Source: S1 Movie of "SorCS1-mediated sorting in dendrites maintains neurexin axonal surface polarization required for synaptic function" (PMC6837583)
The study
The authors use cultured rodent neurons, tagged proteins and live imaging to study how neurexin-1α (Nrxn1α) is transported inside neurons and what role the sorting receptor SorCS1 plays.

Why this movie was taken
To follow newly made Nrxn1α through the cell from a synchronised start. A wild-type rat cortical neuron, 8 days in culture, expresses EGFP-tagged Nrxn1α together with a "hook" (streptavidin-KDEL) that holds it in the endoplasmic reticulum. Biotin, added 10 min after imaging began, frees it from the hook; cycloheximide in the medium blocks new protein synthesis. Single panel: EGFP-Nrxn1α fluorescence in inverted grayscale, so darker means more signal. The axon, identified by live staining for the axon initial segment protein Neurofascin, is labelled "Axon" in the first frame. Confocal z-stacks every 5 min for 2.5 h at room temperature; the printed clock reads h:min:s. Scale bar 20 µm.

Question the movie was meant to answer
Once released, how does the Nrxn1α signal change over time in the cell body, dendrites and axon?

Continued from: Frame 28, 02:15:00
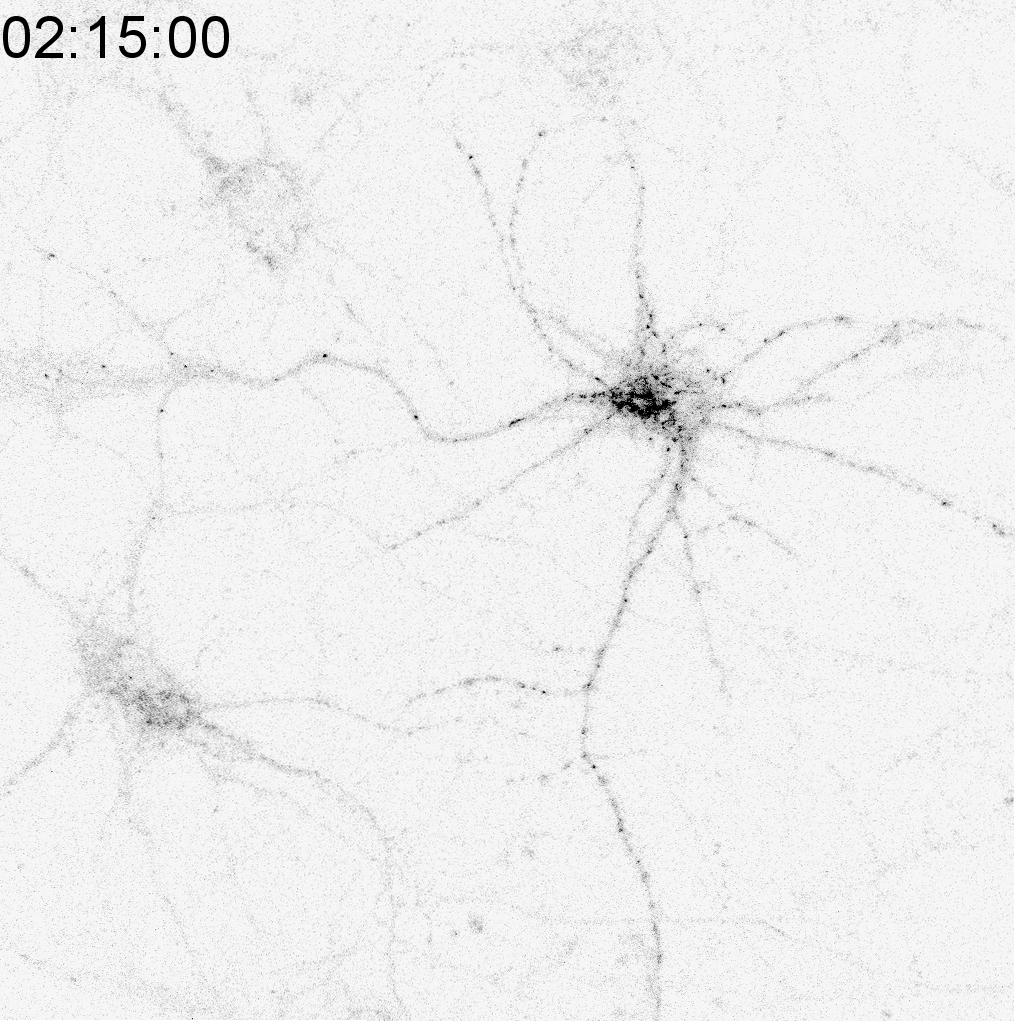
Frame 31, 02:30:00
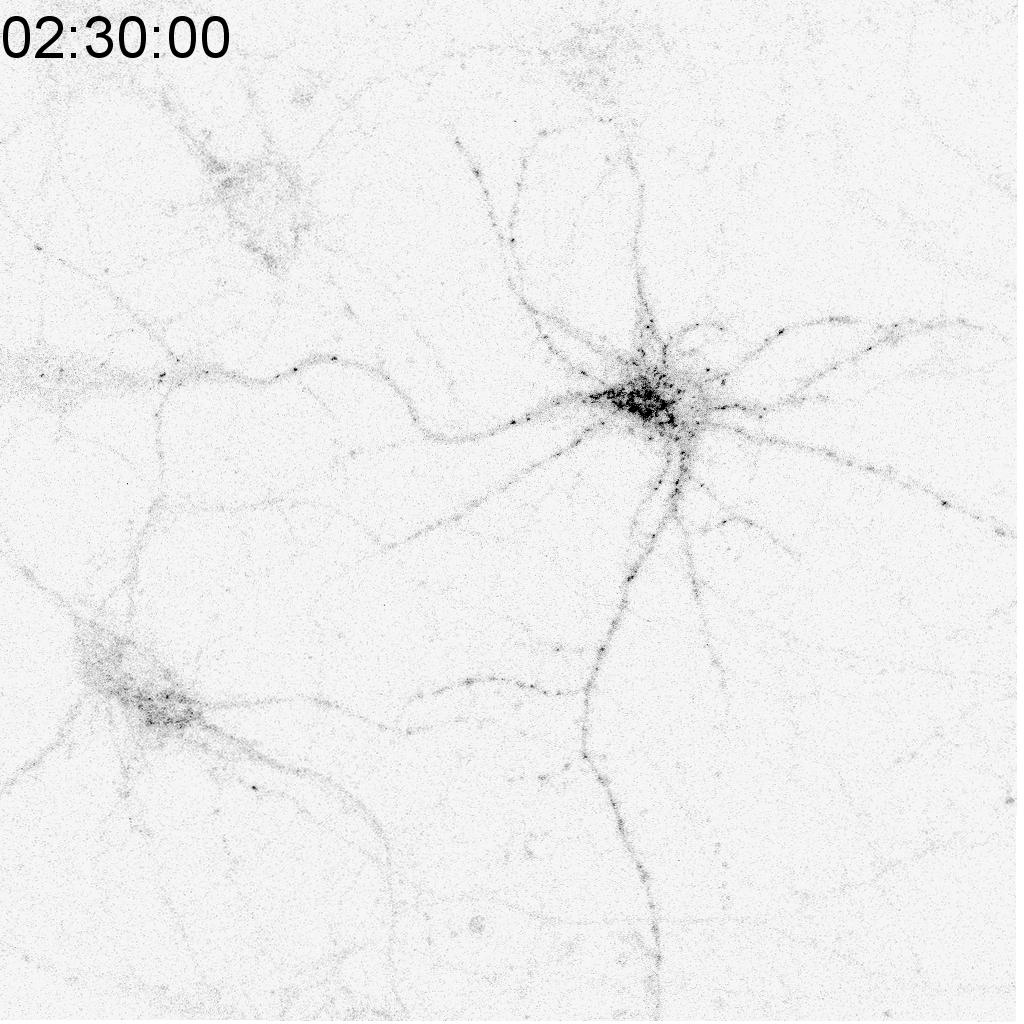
The neuron ends the movie, 140 min after biotin, still distributing Nrxn1α from its Golgi to dendrites and axon. The Golgi keeps a granular core, but its dense area has shrunk to about 25 µm², a little over half its 75-min size, so it has been emptying or dispersing slowly rather than breaking up at once. By 150 min its axon-facing side forms a clumped wedge reaching into the axon base, probably carriers or Golgi elements gathering before the initial segment, and many small puncta are scattered through the rest of the cell body.

In the axon, puncta appear at different positions along the far stretch from frame to frame, most densely at 145 min, while the underlying signal shows no further clear rise. This suggests continued traffic with arrival roughly balanced by onward movement or surface insertion, although direction cannot be read at this frame rate. Strings of puncta also persist at the bases of the thick dendrite and the one above the Golgi, and the diffuse signal around the cell body has levelled off at its raised value.

Across the movie, the released pool passes from ER to Golgi, then appears in dendritic carriers and probably at the somatodendritic surface, and only later clearly enters the axon. That order is compatible with transcytosis through dendrites, but testing it would require surface labelling or blocking endocytosis.

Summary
The neuron held EGFP-Nrxn1α in an ER-like pattern through the cell body and dendrites until biotin, at 10 min, freed it from the hook. Little moved by 20 min. From 30-35 min the cargo gathered in dense lobes beside the nucleus, very probably the Golgi, and by 55-75 min the surrounding reticular signal had largely cleared. Dendrites held spots from the start, so pre-existing and newly released cargo overlap there. Their proximal clusters dispersed by about 50 min, and puncta appeared in the short dendrite beside the Golgi by 70-75 min. From 80-85 min the dense Golgi area began to shrink and diffuse signal rose around the cell body, probably reflecting surface delivery. Puncta gathered at the axon base from 85-95 min, filled the proximal axon at 100 min and reached its far stretch by 110 min. Thereafter the neuron supplied both compartments while the Golgi slowly lost dense area but kept a core. With synthesis blocked, these changes mostly reflect redistribution of one pool, probably by vesicles on microtubule motors.

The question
After release, Nrxn1α in the cell body shifts from a widespread ER pattern to a compact Golgi-like mass (35 and 75 min), whose dense area falls from about 46 µm² at 75 min to 25 µm² at 150 min as puncta and diffuse signal spread around it. Dendrites lose diffuse signal and early clusters, keep changing puncta, and regain signal mainly near the cell body. The axon stays faint and smooth through 75 min, gains puncta and nearly half again in overall signal by 110-115 min, and keeps both at 150 min. The movie answers this clearly for the order of visible changes, but only partly for amounts, because the cell body display saturates. Bleaching is uncorrected, although a weakly labelled neighbour stays nearly steady after 55 min. It is one neuron, and total EGFP cannot show whether axonal Nrxn1α first visited the dendritic surface. Earlier work favoured direct axonal targeting of Nrxn1α (PMC8946247), so both routes remain open here.

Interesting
1. Puncta gathered at the axon base from 85 min, before clearly occupying the shaft at 100-115 min. The initial segment, or the exclusion zone just before it (PMC4814528), may delay carriers, or supply may simply have risen then. The accumulation is fairly certain, the delay a guess. Faster imaging with Neurofascin labelled, with and without ankyrin-G knockdown, could test it.

2. The thick dendrite's patch split into clusters by 35 min and dispersed by about 50 min. Local ER exit sites or ER-Golgi intermediate compartments may process Nrxn1α there, as for other cargo in rat cortical dendrites (PMC5624785). The dispersal is clear, the identity uncertain. Co-imaging Sec31, ERGIC53 and Golgi markers would test it.

3. Diffuse signal around the cell body and dendrite bases more than doubled between 75 and 135 min, starting before the axon filled. Surface insertion is the likeliest cause: blur from the Golgi should fall as the Golgi dims, and a companion neuron releasing transferrin receptor shows no such rise. Cell spreading could contribute. I am moderately confident. Surface anti-GFP labelling or a pH-sensitive tag, with a membrane marker for shape, would test it.

